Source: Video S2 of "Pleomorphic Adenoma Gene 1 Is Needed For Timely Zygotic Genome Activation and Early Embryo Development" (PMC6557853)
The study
The authors ask whether PLAG1, a zinc finger transcription factor and oncogene, has a role in fertility, zygotic genome activation and preimplantation development. They use Plag1 knockout mice (CD-1 strain), breeding tests, single-embryo RNA-seq and time-lapse imaging.

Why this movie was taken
It is the representative matPlag1KO movie; Video S1 is the wild-type counterpart. Knockout females were superovulated and crossed with wild-type males, so the embryos are heterozygous and lack the maternal Plag1 allele; the frames are labelled "KO". Zygotes were placed in a live-cell imaging incubator and filmed from the zygote stage on a Nikon Ti-E microscope with an EM-CCD camera. The frames are greyscale, single panel, and no fluorescent marker is described. One image every 30 min; the printed clock runs from 0 to 89 h. Scale bar 100 µm. A printed caption, "Time in 2-cell stage:", is for hours spent in that stage, written beside each embryo.

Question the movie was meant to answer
How do embryos without maternal Plag1 develop over time, and how long do they spend in each cleavage stage?

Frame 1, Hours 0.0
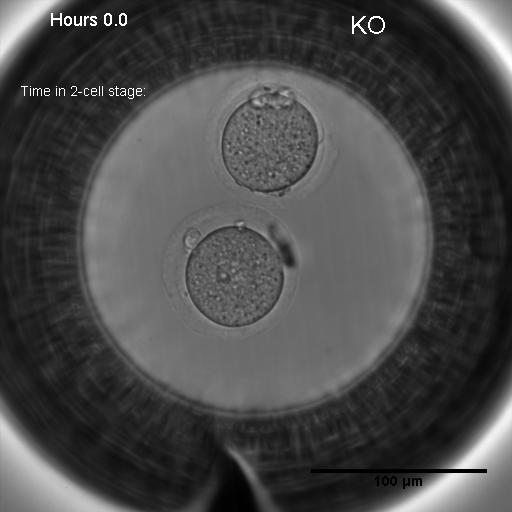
Two mouse embryos are at the one-cell stage, each a single large cell inside its zona pellucida, the glycoprotein shell that holds the cleaving cells together. The granular cytoplasm carries the organelles, mRNAs and proteins laid down in the oocyte. In mice generally, these stores run the first cell cycle, with minor zygotic transcription starting late in the one-cell stage and the major wave of genome activation coming during the long two-cell stage, while maternal transcripts are cleared. Cleavage then divides the egg without growth, ahead of compaction and blastocyst formation.

These oocytes developed without PLAG1, so the zygotes inherited no maternal supply; the sperm brought an intact allele, which can help only once it is transcribed. The time spent at the two-cell stage therefore tests whether the handover to the embryonic genome is delayed.

Neither embryo has a cleavage furrow. The lower one has a rounded body beside it under the zona, probably a polar body, and a small round structure in its cytoplasm that may be a pronucleus or its nucleolar precursor. The upper one carries refractile fragments at one pole, probably a degenerating polar body. Two pronuclei cannot be resolved in either, so fertilisation is inferred from the experiment and will be confirmed by normal cleavage.

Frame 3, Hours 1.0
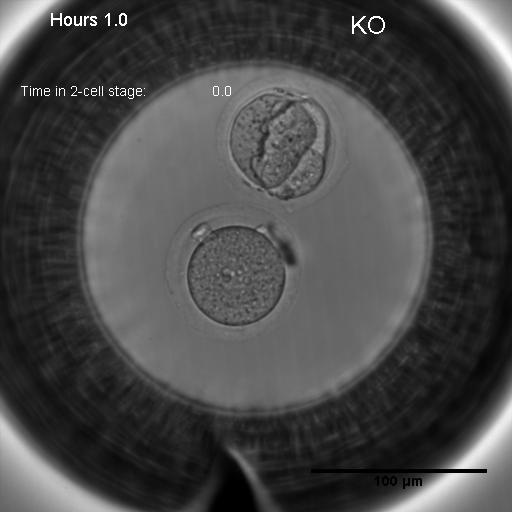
The upper embryo has completed, or is finishing, its first cleavage: it was a single sphere at 0.5 h and is partitioned by 1.0 h, when the caption starts its two-cell clock. Furrowing, presumably driven by an actomyosin ring, therefore fits within about 30 minutes. In mouse zygotes the first mitosis takes roughly two hours, so this embryo was probably already in M phase at the start, with its pronuclear envelopes broken down, which would explain why no pronuclei were visible.

The new boundary is ruffled, as cortex often is just after cytokinesis. Besides two large masses, there is a smaller granular lobe, which could be part of a blastomere in another plane, a fragment or an uneven division; later rounding up should tell.

The lower embryo remains one cell. Its small central round bodies persist, more consistent with nucleolar precursors in apposed pronuclei, so it is probably still before mitosis. Maternal PLAG1 absence did not block this first division.

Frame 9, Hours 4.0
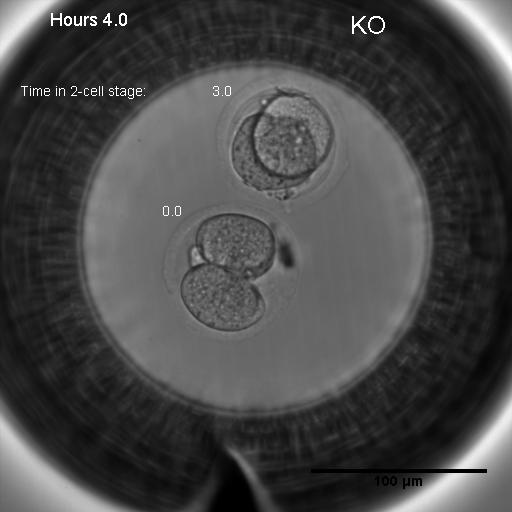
The lower embryo has now gone through its first mitosis. Its nucleolar precursors, visible at 1.0 h, faded by 1.5 h and could not be found from 2.0 h, which probably marks pronuclear envelope breakdown as the parental chromosomes condense for the spindle. The cell stayed spherical until 3.5 h and was two similar-sized blastomeres by 4.0 h. M phase of about two hours followed by furrowing within 30 minutes matches mouse zygotes generally, so stored maternal products without PLAG1 can run this division. The polar body sits in the cleft between the daughters.

The upper embryo's blastomeres have relaxed from ruffled to smooth and rounded by about 3 h, probably as cortical actomyosin settles into interphase tension. The extra lobe is no longer separate: two large cells now overlap, and the darker central area is where light crosses both, so a three-part or uneven division is unlikely. The two embryos enter the two-cell stage 3 h apart, so each needs its own clock.

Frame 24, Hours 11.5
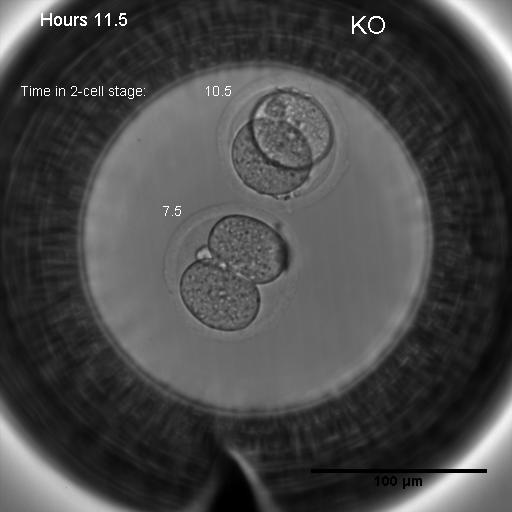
Both embryos stay at the two-cell stage, now for 10.5 h (upper) and 7.5 h (lower), with no furrow or fragmentation. In mouse generally this stage lasts about 20 h, with a brief G1, a few hours of S phase and a long G2. Both are therefore probably in or near G2, approaching or entering the major wave of genome activation. None of this is visible in transmitted light, and it is too early to call a delay.

What moves is the cortex and cell contact. The lower embryo's sisters flatten along a broad interface within an hour of cytokinesis, then by about 8.0 h become rounder with a narrower contact, and hold that shape. Shifting cortical tension after mitosis probably explains this; it is not compaction, which normally begins at the eight-cell stage. The upper pair becomes rounder and overlaps less.

A small round body sits outside the upper embryo's cells at 5.5 to 6.0 h, in the cleft between its blastomeres. From 6.5 to 7.5 h a similar body lies over the upper blastomere instead. It is probably a polar body or fragment sliding across the cell surface, rather than a nucleus coming into view.

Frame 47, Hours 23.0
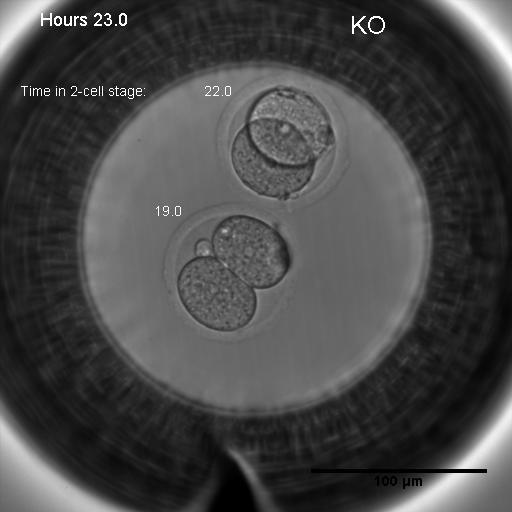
Neither embryo has entered its second mitosis: the upper has spent 22.0 h and the lower 19.0 h at the two-cell stage, with no furrow in any of the four blastomeres. These cells are probably in late G2, which in mouse must follow genome activation: blocking zygotic transcription arrests embryos at two cells. The upper embryo is now slightly beyond the usual 20 h or so. Delayed activation without maternal PLAG1 could explain that, but so could culture conditions, since CD-1 embryos can stall here in some media, or normal variation. The smooth, unfragmented blastomeres argue against degeneration.

The upper embryo's polar body or fragment crosses the blastomere between about 15.5 and 21 h and ends at the cell margin, bulging past it. A bright body in the overlap of the two blastomeres, possibly a nucleolus, hardly moves meanwhile, so the fragment probably slid through the space beneath the zona rather than being carried round by a turning cell.

The lower embryo's sisters now share a straighter contact, a modest adhesion or tension shift, while its polar body looks rounder. A faint ring becomes discernible in the centre of one sister, possibly its nucleus or nucleolus, which would fit a cell still in interphase.

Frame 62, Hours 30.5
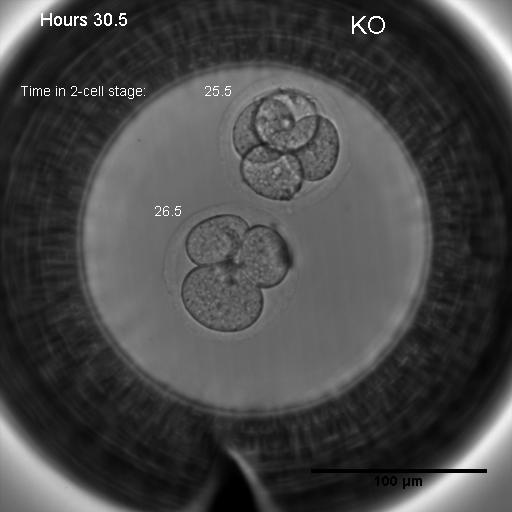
Both embryos have now left the two-cell stage, so neither arrested there. Since blocking zygotic transcription stops mouse embryos at two cells, enough of the genome was probably activated without maternal PLAG1. The upper embryo's two blastomeres divide together between 26.0 and 26.5 h, giving four smaller cells in a compact, overlapping cluster, and its counter stops at 25.5 h. In the lower embryo, one blastomere cleaves between 30.0 and 30.5 h while its sister stays whole: a transient three-cell embryo, reflecting the asynchrony common at this division. A faint central body, possibly a nucleolus, was last discernible in the dividing cell around 28.0 h, so its nuclear envelope may have broken down soon after.

The 3 h offset from the first cleavage has widened to 4 h, so the embryos keep broadly similar cycle lengths on separate clocks. About 25.5 and 26.5 h both exceed the usual 20 h or so, consistent with slowed genome activation or a longer G2. However, the two embryos in the wild-type companion movie are printed at 23.5 and 24.5 h. Most of the excess over 20 h is therefore shared with wild type, probably set by strain or culture, and what remains here is 1 to 3 h.

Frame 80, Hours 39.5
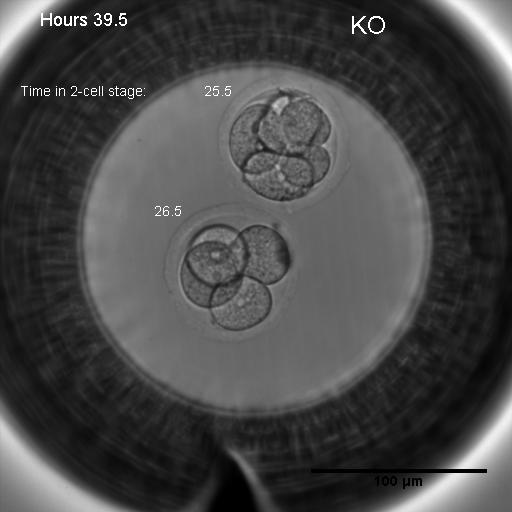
The upper embryo has begun its third cleavage. Its four blastomeres hold their arrangement through 39.0 h, then by 39.5 h two of them are replaced by smaller, overlapping cells: about six in all, though the stacking prevents an exact count. Its four-cell stage therefore lasted about 13 h, a little above the 10 to 12 h usual in mouse but equal to the 12 to 13 h that I measure in the two wild-type embryos of the companion movie. If the long two-cell stage reflects a delay, it has not carried over into a slower next cycle, which fits a problem limited to the time of genome activation better than generally poor health.

In the lower embryo, the second blastomere divides between 30.5 and 31.0 h, so the three-cell state lasted less than an hour. The four daughters pack into a staggered cluster, then hardly move. Small bright central bodies, probably nucleoli, persist in some of them, suggesting interphase.

Individual cell outlines remain distinct in both embryos, so compaction has not begun.

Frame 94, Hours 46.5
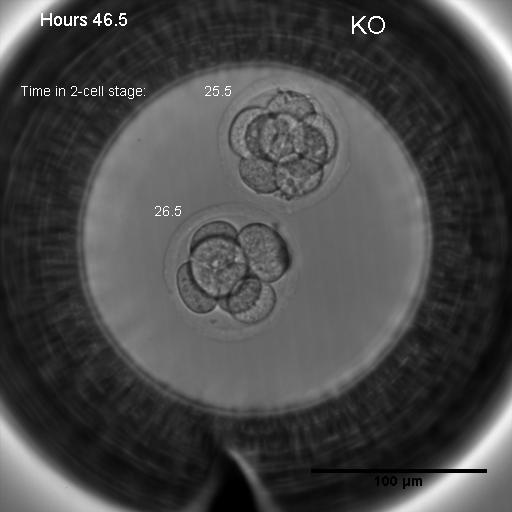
The lower embryo has now entered its third cleavage. Its lowest blastomere loses its central body, probably a nucleolus, between 44.5 and 45.0 h, suggesting nuclear envelope breakdown, and is two smaller cells by 46.5 h. The cell lying behind the central blastomere also splits by 46.5 h, while the central and neighbouring large blastomeres still look whole: about six cells. The two that divided are sisters, both born from the blastomere that cleaved second at 30.5 to 31.0 h.

This embryo's four-cell stage lasted about 15 h, longer than its neighbour's 13 h, the 12 to 13 h of wild-type embryos in the companion movie, or the usual 10 to 12 h. The embryos' offset has grown from 3 h at the first cleavage to about 7 h. My earlier inference that the delay does not carry into the next cycle therefore holds only for the upper embryo; maternal PLAG1 loss, culture conditions or individual variation could explain the difference.

The upper embryo finishes dividing by about 42.0 h, with approximately eight cells, then largely holds its arrangement. Its blastomeres still bulge separately, so the E-cadherin-dependent flattening of compaction, which normally follows hours into this stage, is not yet visible.

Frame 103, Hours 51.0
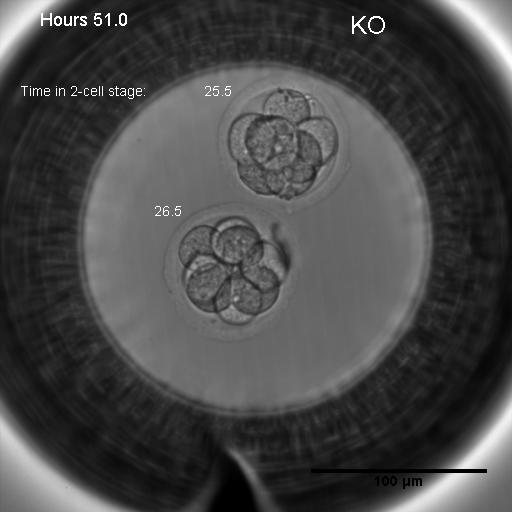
The lower embryo completes its third cleavage, with its two remaining large blastomeres dividing one after the other. The outer one is still whole at 48.5 h and is two cells by 49.0 h. The central one loses its bright central body, probably a nucleolus, between 46.5 and 48.0 h, stays large through 49.5 h, and is replaced by smaller cells by 50.0 h. That order fits nuclear envelope breakdown followed by mitosis. By 51.0 h the daughters have shifted into a staggered cluster of about eight.

The round thus took about 3.5 to 4 h, and it follows lineage. These last two cells are sisters from the blastomere that divided first at 30.5 h, and they took about 18 to 20 h; the other pair took 15 to 16 h. Sisters therefore keep similar timing while cousins differ, so the slower pace was probably inherited from one two-cell blastomere. Such asynchrony also occurs in other mouse embryos, with delayed compaction in some cells [PMC9174281], so it need not come from maternal PLAG1 loss.

In the upper embryo, central boundaries blur around 49.0 to 50.0 h, then cells bulge distinctly again by 51.0 h, some apparently smaller. This may be transient flattening, or rounding and early fourth cleavage; focus and overlap prevent a firm choice. Neither embryo shows sustained compaction.

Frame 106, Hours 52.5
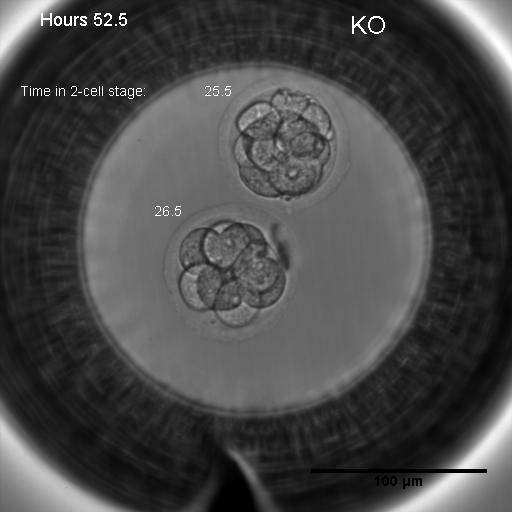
The upper embryo is now in its fourth cleavage, moving from eight cells toward sixteen. Its large central blastomere becomes rounder and sharply outlined by 51.5 h, consistent with mitotic rounding under raised cortical tension, and smaller overlapping cells occupy its place by 52.0 to 52.5 h. I estimate 10 to 13 cells. One large cell at the embryo's edge shows a clear central body, probably a nucleolus, at 52.0 and 52.5 h, so it is probably still in interphase and the round is asynchronous. This favours the earlier reading of rounding and early division at 51.0 h, though brief flattening beforehand remains possible, since mitotic cells generally loosen their contacts. Counting from the third cleavage at 39 to 42 h, the eight-cell stage took roughly 9.5 to 12.5 h, near normal, so this embryo's slow period still looks confined to the two-cell stage.

The lower embryo remains at about eight cells. Its blastomeres slide over one another and retain probable nucleoli, fitting early interphase. Cells in both embryos still bulge individually, without sustained compaction.

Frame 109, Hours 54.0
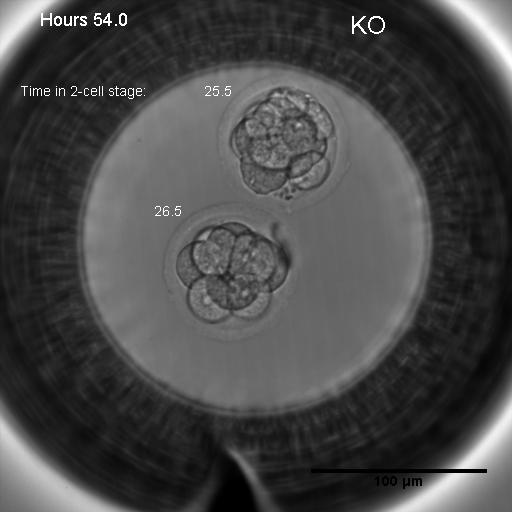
The upper embryo's fourth cleavage continues, and the edge blastomere I judged to be in interphase at 52.5 h has now divided. Its central body, probably a nucleolus, fades by 53.0 h and is not discernible at 53.5 h. By 54.0 h two smaller cells lie in its place. Nuclear envelope breakdown around 53 h, then a mitosis of roughly an hour, would explain that order. The large blastomere beside it still looks whole, so the round, under way since about 51.5 h, is probably unfinished, with perhaps 12 to 15 cells. Boundaries among the central cells have become harder to trace, possibly from closer adhesion, but stacked small cells would look similar, and the newly divided cells still bulge.

The lower embryo stays at about eight cells. Its blastomeres shift together and some central ones now meet along straighter contacts, perhaps an early rise in adhesion. The outer cells remain rounded, and a probable nucleolus persists in at least one, so this is interphase rearrangement rather than established compaction.

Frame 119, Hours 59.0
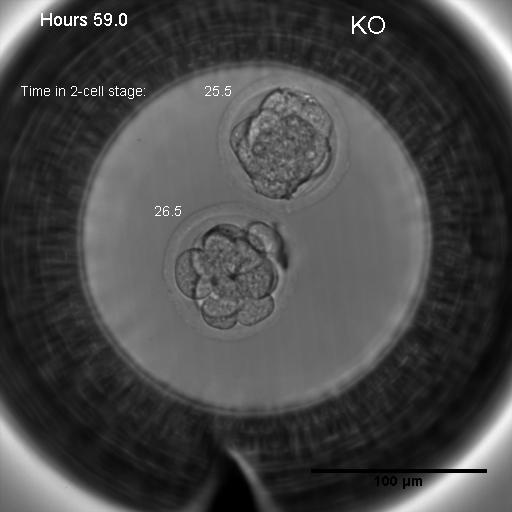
The upper embryo is now compacting. Between 55.0 and 57.5 h its central cell boundaries dissolve into one granular mass, and the outer cells flatten against it from bulging spheres into a more angular rim. The state persists to 59.0 h, so unlike the blurring near 49 to 50 h it is sustained. E-cadherin adhesion and falling tension at cell contacts probably drive it. Mouse embryos generally compact late in the eight-cell stage, so doing so during or after the fourth cleavage is late relative to cell number. It is not peculiar to this genotype, though: of the two wild-type embryos in the companion movie, one flattens before its fourth cleavage and the other only after it. Some edge cells still protrude, so compaction is incomplete, and the hidden boundaries prevent a cell count.

The lower embryo has entered its fourth cleavage. A furrowed pair of smaller cells replaces an outer blastomere by 56.0 h and another pair appears by 56.5 h. Another cell rounds up sharply at 58.0 h, consistent with mitosis, and is no longer recognisable at 59.0 h. Its eight-cell stage began after staggered divisions at about 46 to 50 h, so the following cycle looks near normal, and the lag behind its neighbour is now roughly 5 h. Closer central contacts hint at adhesion, but its outer cells still bulge.

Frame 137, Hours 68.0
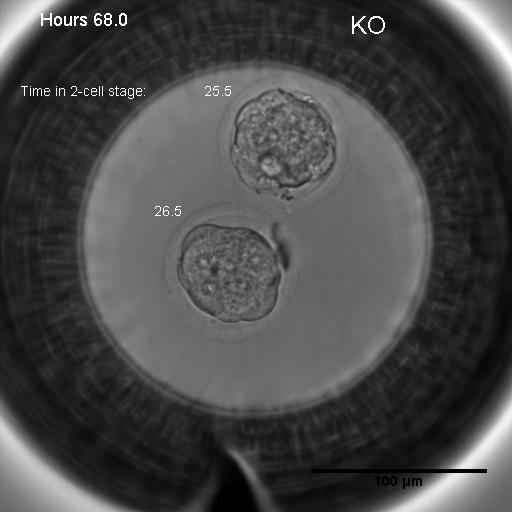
The lower embryo has now compacted. Its cells still bulge at 60.5 h; one is small, round and probably just divided, while a larger dark-centred one beside it is sharply rounded and probably in mitosis. By 62.0 h most have merged into a continuous mass, and by 63.5 h a smooth outline encloses nearly all of it and persists. Probably, as the fourth cleavage ended, cells stopped rounding for mitosis and cadherin-based adhesion with outer-surface actomyosin tension spread their contacts. Small bright bodies at 68.0 h, probably nucleoli, suggest interphase. It trails its neighbour's compaction by about 6 to 7 h, similar to the 5 to 7 h lag in the two preceding cleavages.

The upper embryo stays compacted through 62.0 h, then a small rounded profile stands out at its rim at 63.0 h and several more follow at 63.5 to 65.0 h before the outline smooths by 66.5 h. This is probably a fifth cleavage, though no single division can be followed. A clear round structure, roughly 10 µm across, appears near its edge at 65.5 h and persists. It may be a first fluid pocket of the blastocoel, built by outer cells pumping ions behind tight junctions, but a vacuole or excluded fragment would look similar; expansion would decide.

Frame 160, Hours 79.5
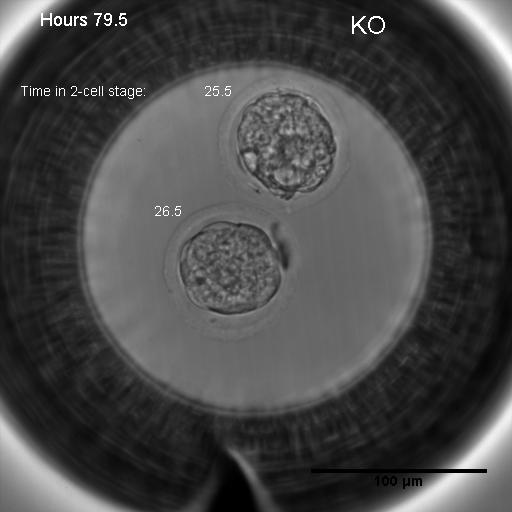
The upper embryo is probably starting to cavitate. Through 75.5 h its only evident large clear structure is the one I raised as a possible blastocoel. That structure drifts to the embryo's margin without expanding, so it is more likely a vacuole or excluded fragment. Several new clear pockets lie among the cells by 77.5 h, and by 79.5 h they are larger and brighter, both centrally and near the lower edge. In mouse, the outer cells pump ions behind tight junctions, water follows, and many small lumens merge into one cavity. The embryo has not enlarged: its diameter falls by about 5% between 71 and 78 h, probably as the compacted cells tighten, and has only begun to recover by 79.5 h. Stress vacuoles could look similar; merging and expansion would decide.

The lower embryo loosens and recompacts, probably for its fifth cleavage. One smooth lobe at its edge at 68.5 h is a pair of overlapping rounded profiles at 69.0 h, probably a cell that has just divided. Other cells bulge from the outline at 69.5 to 70.0 h, rounded profiles stand out at 72.0 h, and a smooth contour returns by 77.5 h. This begins about 6 h after its neighbour's comparable loosening. It shows no cavity, consistent with that lag.

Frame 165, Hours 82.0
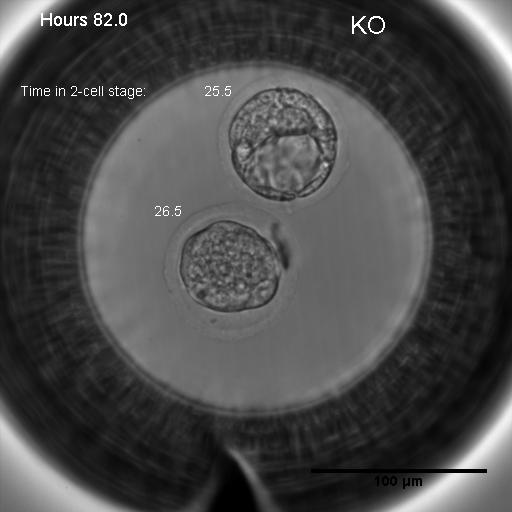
The upper embryo is now a blastocyst, which settles the earlier doubt: its clear pockets were nascent lumens rather than stress vacuoles. They grow and merge at the lower side between 80.0 and 81.0 h, and by 82.0 h a single cavity fills nearly half the embryo's profile. The embryo also widens by roughly a tenth and its outline becomes rounder, so fluid is probably entering under pressure as well as pooling from the smaller lumens. Ion transport and tight junctions in the outer cells would provide both influx and seal. Those around the cavity stretch into a thin rim, presumably trophectoderm, while the thick cell group opposite probably contains the inner cell mass. The older clear structure stays outside the cavity, supporting a vacuole or excluded fragment.

Maternal PLAG1 is therefore dispensable for cavitation in this embryo, although the paternal allele may contribute. The lower embryo remains compacted; a rounded profile near its margin from 81.0 h could be a cell or early lumen.

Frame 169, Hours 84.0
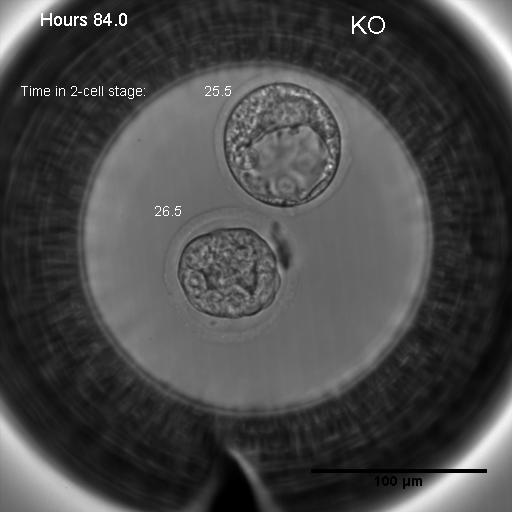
The upper blastocyst is expanding as its trophectoderm keeps pumping fluid inward. Its diameter rises steadily by roughly a tenth in two hours, implying about 30% more volume if it is near spherical. The perivitelline space narrows, and the roof of the cavity becomes a broader arch beneath the probable inner cell mass. No collapse interrupts this, so the epithelial seal appears to be holding. Faint patches across the cavity are probably flattened mural trophectoderm seen face-on, with one ring around a central body likely being a nucleus and nucleolus. A round body now projects at the cavity's edge; it could be the old vacuole or fragment, or a cell.

The lower embryo may be starting to cavitate. A bulge disturbs its margin at 83.5 h, and by 84.0 h dark-edged internal boundaries separate a central region from rounded peripheral profiles. Opening lumens would fit, but its size is little changed, so cell rearrangement or division remains possible. Merging, clear pockets would confirm cavitation.

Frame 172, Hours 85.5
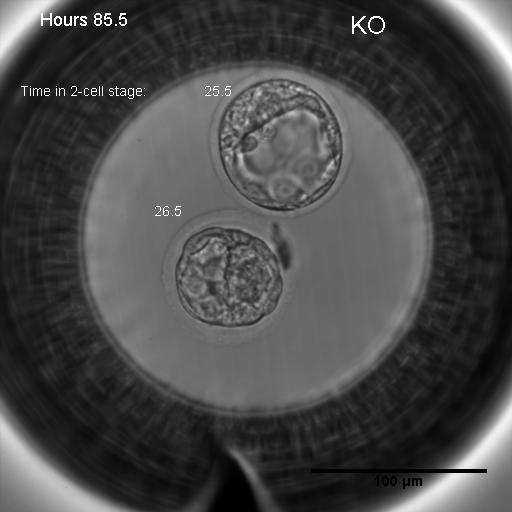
The lower embryo has begun cavitating, which resolves the doubt at 84.0 h: fluid is collecting between its cells. Clear rounded profiles appear along one side by 84.5 h, and by 85.0 to 85.5 h they form a larger clear region, still crossed by partitions, with a steep boundary against a granular cell mass, possibly the future inner cell mass. The embryo also widens by roughly a tenth, so net fluid uptake, probably driven by ion pumping in sealed outer cells, fits better than rearrangement alone. Its lumens appear about 7 h after its neighbour's, so both embryos reach cavitation without maternal PLAG1.

The upper blastocyst's diameter grows by another 7% or so, without collapse. Its probable inner cell mass now forms a thinner, oblique cap as the cavity enlarges, and two ring-like patches in the opposite wall support mural trophectoderm nuclei. The round body shifts beneath the cap, where two bodies lie by 85.5 h. They could be fragments, dying cells or protruding inner cells, so the old vacuole is less likely.

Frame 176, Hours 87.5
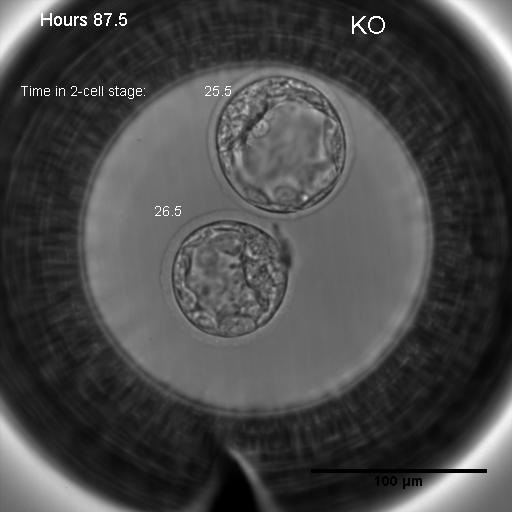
The lower embryo is now a blastocyst: its separate lumens have merged into one main cavity. The partitions between them thin out from 86.0 h and most are gone by 86.5 to 87.0 h. Its diameter grows by about 12%, roughly 40% more volume if near spherical, and its scalloped outline becomes a smooth circle. Fluid pressure is probably stretching the outer cells into the thin trophectoderm now lining the cavity, while the granular mass at one side, probably containing the inner cell mass, is pushed into a crescent. From first clear lumens to a main cavity took about 2 to 2.5 h, against about 4.5 h in its neighbour, so it trails by roughly 5 h, of which 3 h dates from the first cleavage.

The upper blastocyst widens by another 4 to 5% without collapse, and its trophectoderm nearly fills the zona. One of the two bodies beneath its cell cap disappears after 86.0 h, while the other stays attached, possibly a protruding cell or fragment.

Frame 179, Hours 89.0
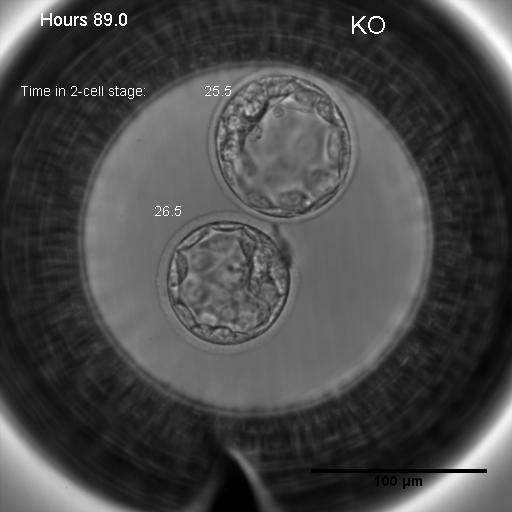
Both embryos end the movie as expanding blastocysts, their trophectoderm still holding fluid under pressure. The lower widens by about 6% (roughly 20% in volume) and the upper by about 4%, without collapse. Lens-shaped cells now line the lower cavity, as stretching probably thins the trophectoderm between its nuclei, while the granular mass, probably containing the inner cell mass, stays at one side. Beside it, a clear rounded profile swells into the cavity by 88.5 h and is gone by 89.0 h: perhaps a residual lumen emptying, or a trophectoderm cell rounding for division.

The body beneath the upper embryo's cell cap shrinks and becomes irregular from 88.0 h, favouring a fragment or dying cell over a protruding healthy cell. Neither embryo hatches.

Maternal PLAG1 is thus not essential for reaching blastocyst in these two embryos, although the paternal allele may compensate. Their two-cell stages of 25.5 and 26.5 h are only 1 to 3 h longer than the 23.5 and 24.5 h printed for two wild-type embryos in the companion movie. That direction fits delayed genome activation, but two embryos per genotype cannot establish it. One of those wild-type embryos degenerates without cavitating, so outcome varies in this culture whatever the genotype.

